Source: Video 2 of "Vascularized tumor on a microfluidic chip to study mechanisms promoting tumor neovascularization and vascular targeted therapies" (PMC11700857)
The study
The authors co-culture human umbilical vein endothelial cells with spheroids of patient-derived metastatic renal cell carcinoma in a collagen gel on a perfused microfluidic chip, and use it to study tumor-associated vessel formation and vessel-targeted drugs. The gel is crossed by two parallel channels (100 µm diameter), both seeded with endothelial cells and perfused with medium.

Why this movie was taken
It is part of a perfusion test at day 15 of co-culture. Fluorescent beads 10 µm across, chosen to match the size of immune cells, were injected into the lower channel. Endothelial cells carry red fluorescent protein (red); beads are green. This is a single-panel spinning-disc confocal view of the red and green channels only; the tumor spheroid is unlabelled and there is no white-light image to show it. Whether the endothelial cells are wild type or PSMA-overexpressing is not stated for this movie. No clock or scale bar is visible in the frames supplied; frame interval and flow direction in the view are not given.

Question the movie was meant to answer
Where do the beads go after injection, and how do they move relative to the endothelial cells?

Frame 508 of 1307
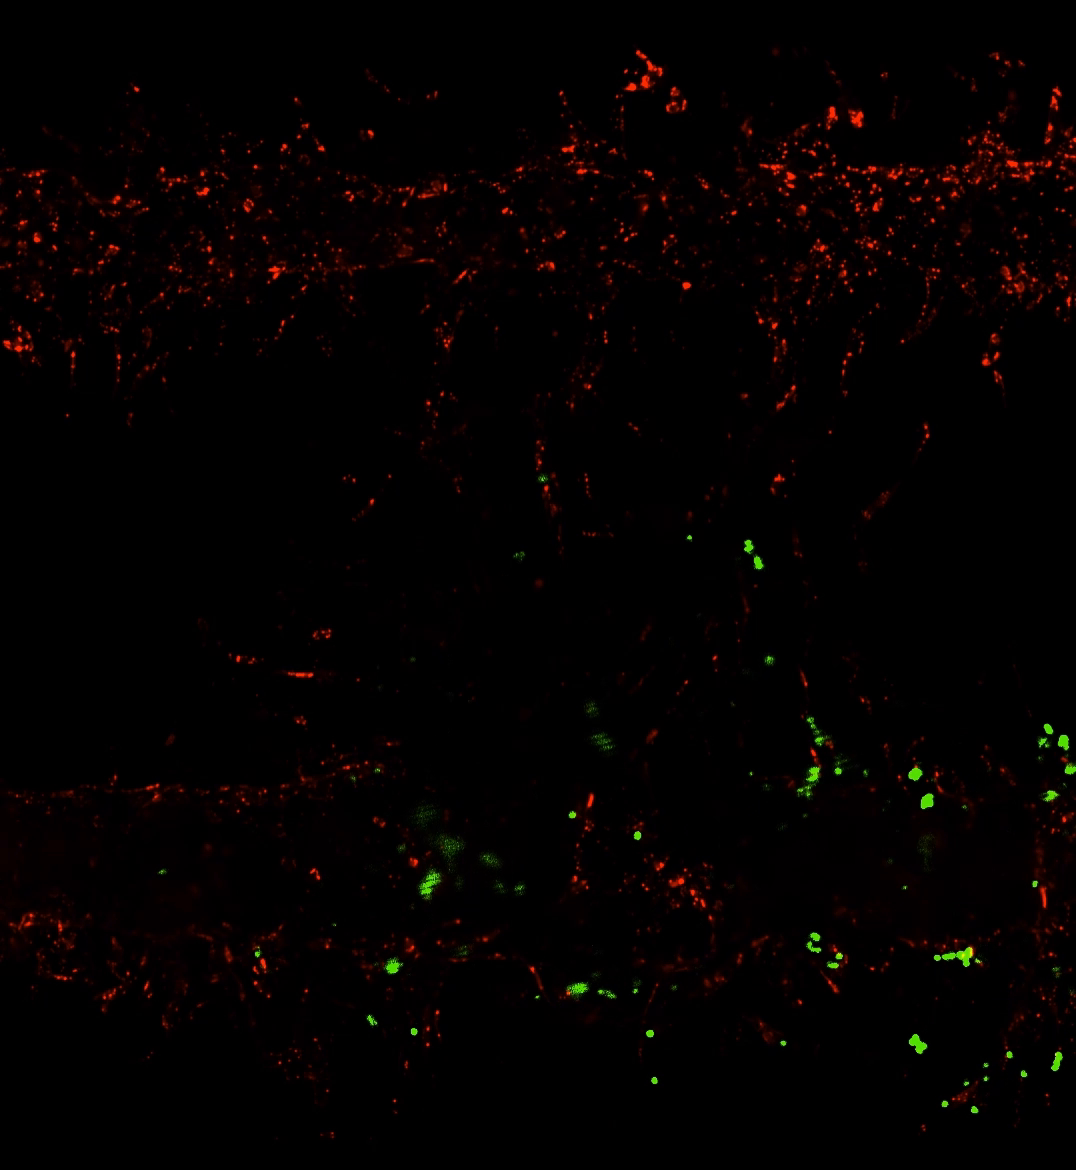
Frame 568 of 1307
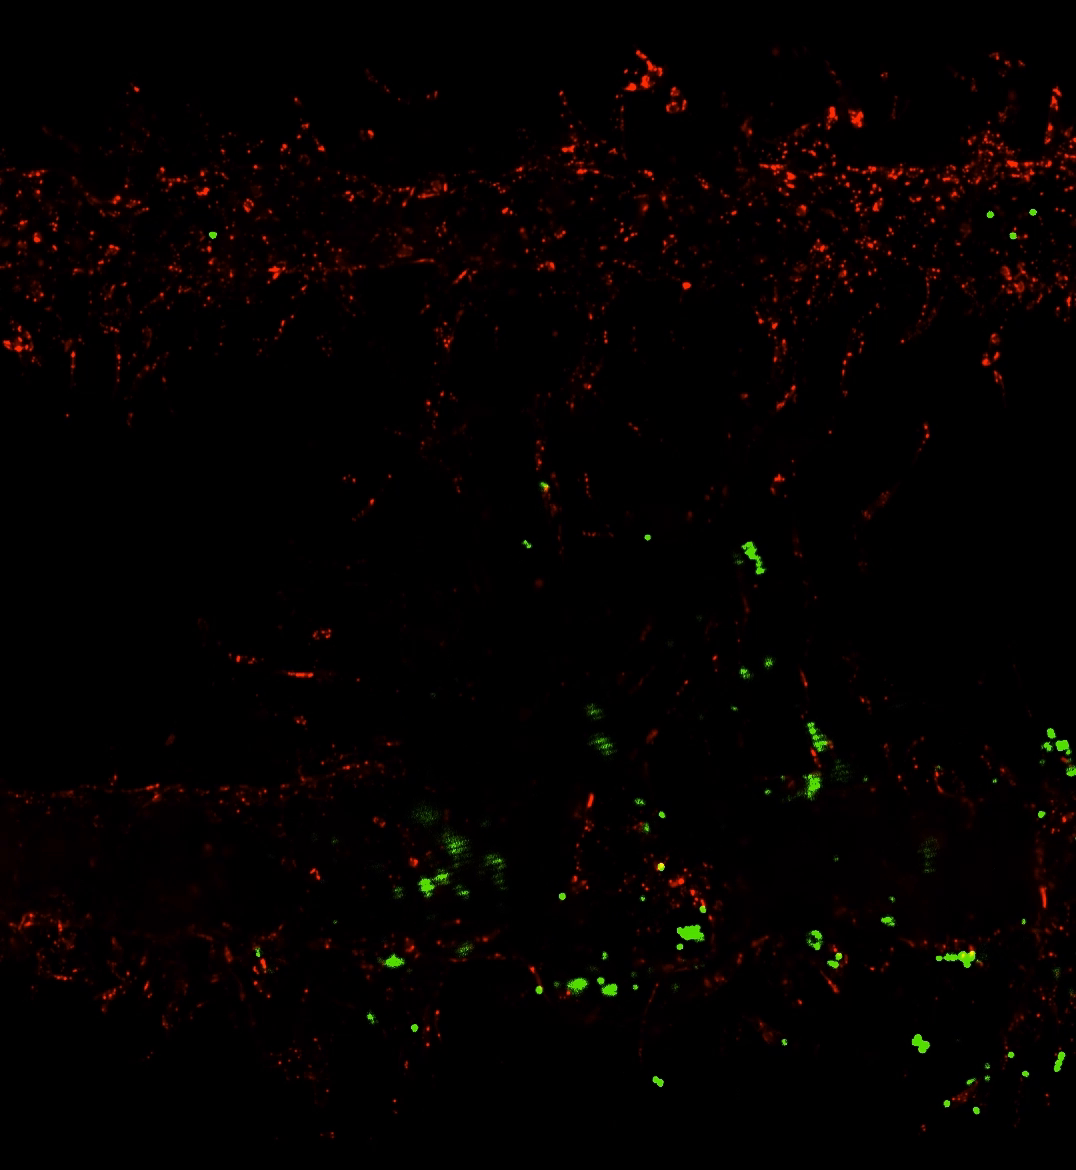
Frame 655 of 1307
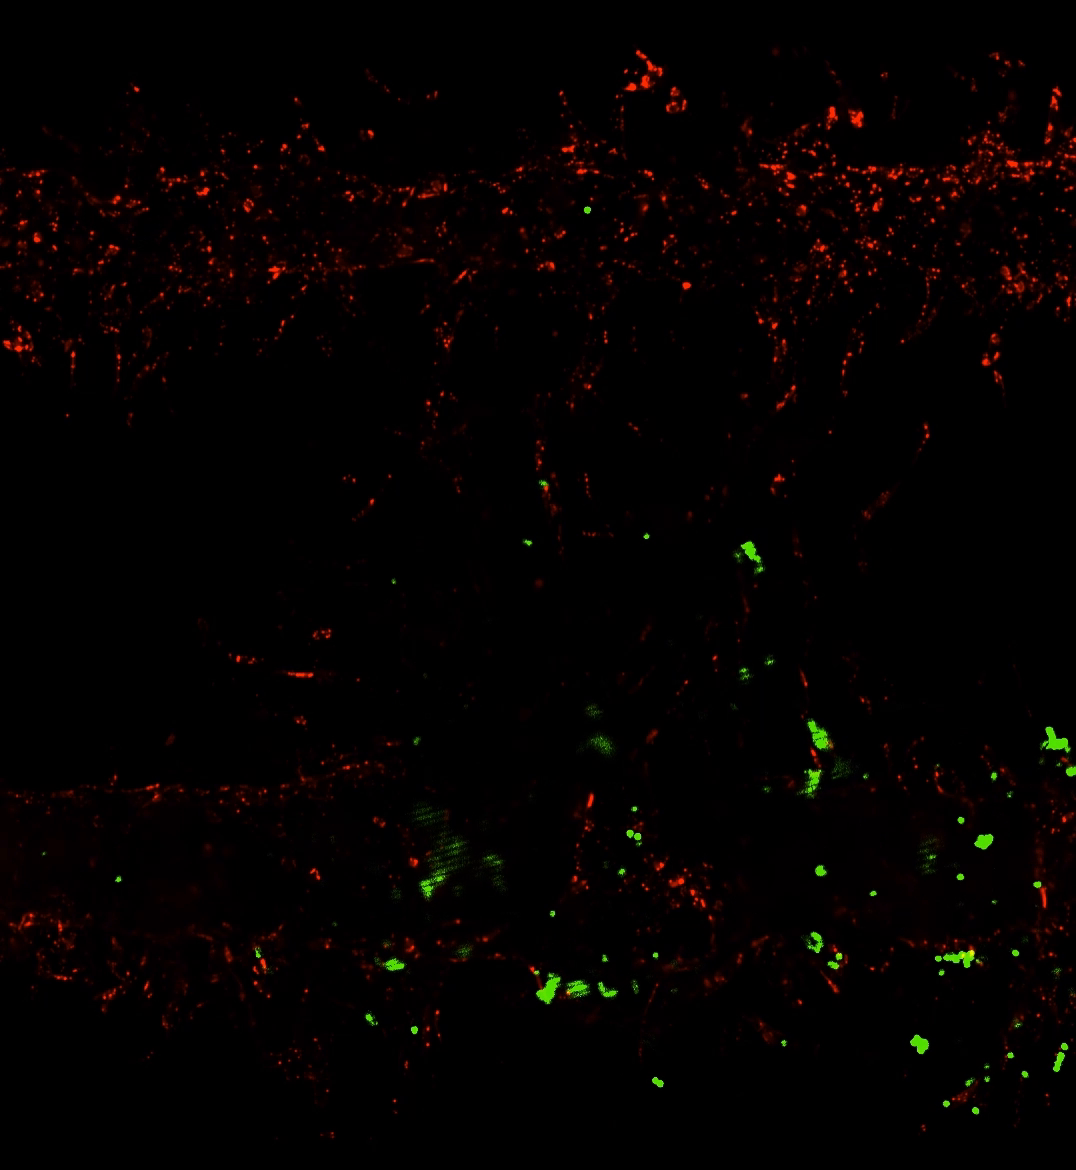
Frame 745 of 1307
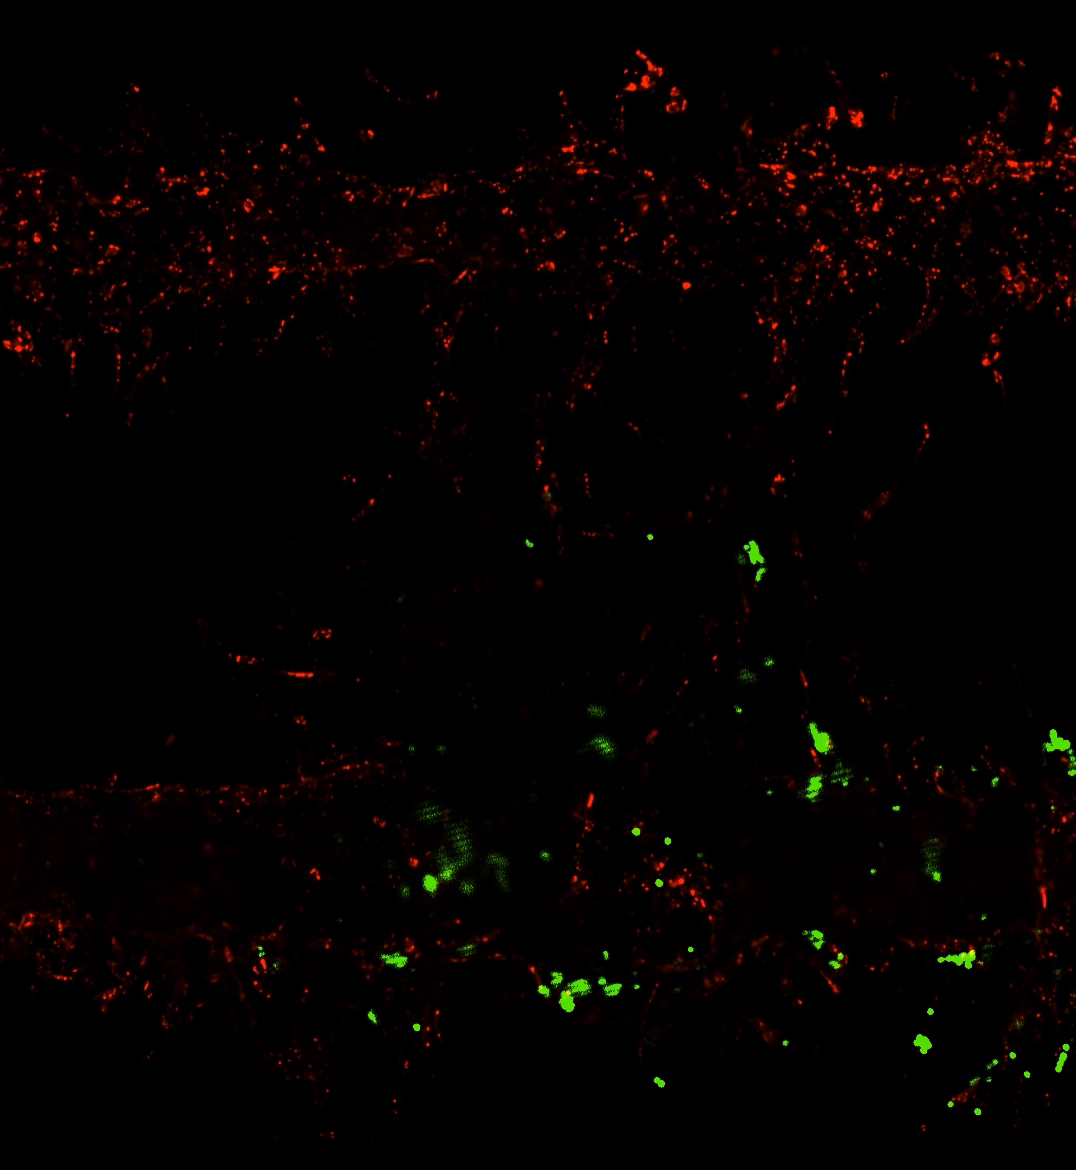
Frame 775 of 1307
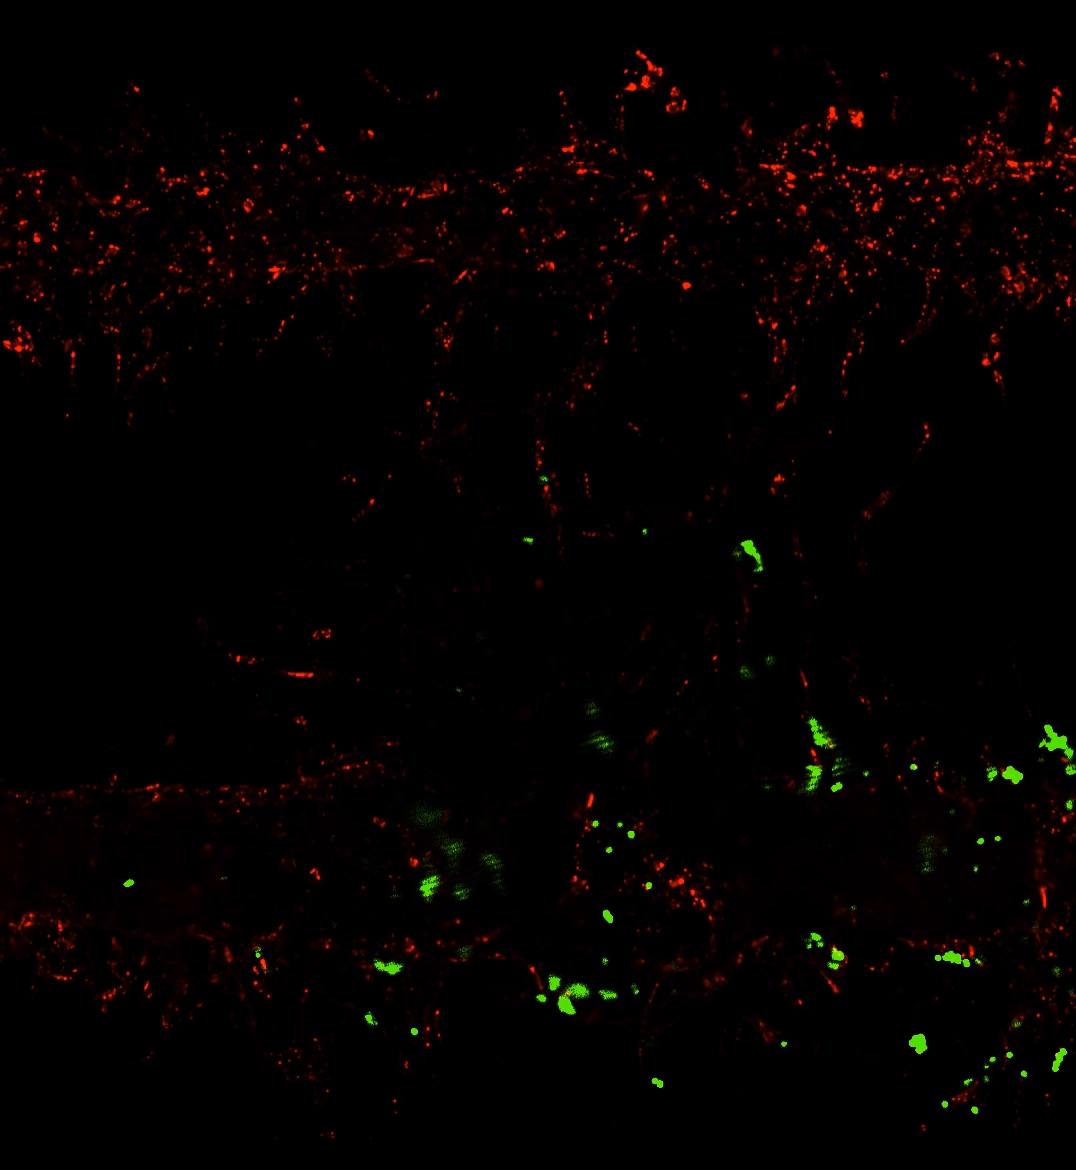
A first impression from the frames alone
A hidden slow line or stagnation point in mid-channel where the tumor overlaps the vessel. In most sampled frames from about 508 to 916, a bead sits at nearly the same place or a few bead diameters along one short slanted line. Between frames 916 and 922, as the upper channel reverses, the occupied spot shifts downstream, and a bead then stays almost fixed in most sampled frames to about 1300. Clumps pass close by at 1117–1126 without removing it. The notes treated the earlier beads as free and recognised the stationary bead only late. This could be one bead rocking on the tumor or floor, or successive beads pausing where flow divides around the tumor. Such a low-shear spot inside a through-flowing vessel is where an immune cell would have time to adhere. Bead identity between sampled frames is not established.

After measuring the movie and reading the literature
Caught bead rocks back and forth near tumor
The suspected slow spot in the perfused vessel is best explained by one caught bead (one case, on one chip) that rocks back and forth, mostly when the channel narrows slightly, and that came to rest at a second place just after a clump of beads went by.

The first reader saw a bead repeatedly at one mid-channel place and proposed a stagnation point. The repeated place is real; that explanation is not supported. What cannot be tested here is pressure, depth, contact and repetition: there is one bead, one chip, and Videos 1 and 3 show the same injection.

From frame 922 to the end a single bead is linked in 129 of 129 kept frames. From 580 to 916 the path is also followed, with a few frames filled by hand and some large steps where a swap is possible. In 508-577 two beads are present. Before 500 the two resting places are almost empty (3 and 5 of 167 frames), which a lasting flow feature would not predict. The bead rests at a sharp limit and repeatedly swings along a narrow line by up to about 50 µm.

At 919 a clump covers the bead, and at 922 a bead rests at a new stop. Upper-channel beads run the other way during 913-922. A pulse that carried the clump into the bead is likely, but this is one event.

What drives the swings? When the bead is displaced, trapped beads above the lower channel shift toward its axis (21 of 23 bead-epochs) and those below shift the opposite way (24 of 28). Opposite directions rule out stage drift. This narrowing follows the bead's position with r = 0.71 and 0.59, the second only slightly above shifted controls (0.51). Uneven injection distending a soft channel and pushing a caught bead to its stop is the likeliest reading, and is inference.

Several measurements go against it as a full account. In two long lulls the bead returned while the channel stayed narrow. Twelve of 48 long-trapped tracks do not follow the bead and two follow it inversely. A second bead moved upstream in 541-574, and the swing is oblique to local flow. Tether, rolling on a soft or sloped surface, and local backflow all remain open.

A caution: red and bright-field hardly change beyond compression noise and appear to be still images under live green, so contact with endothelium cannot be judged live. The spot is over or under the spheroid and near an RFP patch.

The paper says beads became lodged around the spheroid (Figure 3C). Pulsed dilation of gel channels with particle displacement is known (PMC12412620). What is left is a modest mechanical case: a caught particle, with no evidence of a niche where cells would have time to adhere.

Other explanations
1. Stagnation point or slow streamline (first reader): about 7%. For: persistent place at the overlap. Against: before 500 the spots are empty in 162-164 of 167 frames, the place changed at 919-922, neighbours pass.

2. Successive beads replacing one another: about 10%. For: two beads in 508-577; 11 large steps after 583. Against: 129/129 links after 922 with constant single-bead area.

3. Caught or settled bead rolling on tumor, endothelium or floor under drag and gravity: about 35%. For: slow drift back in the slowest flow (720-760); area falls from 46 to 41 px when upstream, so depth probably changes. Against: swings go against the x direction of neighbours. Untested: needs a z-stack.

4. Local backflow moving a caught bead: about 15%. For: opposite x motion to neighbours of unknown depth; a second bead moved the same way in 541-574. Against: most measurable neighbours within 60 px go downstream. Circulating free beads were not searched for systematically.

5. Stage drift or focus: under 2%. Trapped beads shift in opposite directions above and below.

Rivals 3 and 4 overlap with "one captured bead"; the figures are not exclusive.

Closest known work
Nearest opened: PMC12412620: hydrogel channels dilate reversibly under pulsatile flow and particles near the wall shift with each pulse. Same: compliance read from particle displacement. Differs: alginate, controlled pulses, no tumor, particles embedded rather than caught from the lumen.

PMC11700857 (source, opened): same movie; lodging stated, rocking and breathing not described in passages read.

PMC4928115 (opened): load-bearing tethers up to 30 µm on rolling neutrophils, with a forward jump when one breaks. Differs: living cells on P-selectin; no tether seen here.

PMC6481702 (opened): beads, simulated flow and monocyte adhesion at an engineered stenosis; the first reader's idea, with measured flow.

PMC12495391 (abstract only): arteriole model dilates under pulsatile flow.

Left as new: one caught bead making large swings (about 50 µm) loosely coupled to micrometre-scale breathing of a tumor-bearing channel.

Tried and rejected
- Flow speed in the straight left part and the upper channel: beads move too far between kept frames for reliable linking. Slow-flow frames coincide with larger excursions (median 5.0 against 1.0 px; circular-shift p = 0.018), but this proxy favours frames in which beads happen to be linkable.
- RFP registration as a drift control: rejected, red is a still overlay; a first attempt failed on a library argument.
- Simple elastic recoil: not a full account (720-760 and 1035-1060 lulls).
- Upper-channel reversal as the cause of the 916-922 shift: it coincides, but so does the clump; one event cannot separate them.
- Literature searches gave no direct match for a rocking caught bead in a tumor chip; they match only words in titles and abstracts.

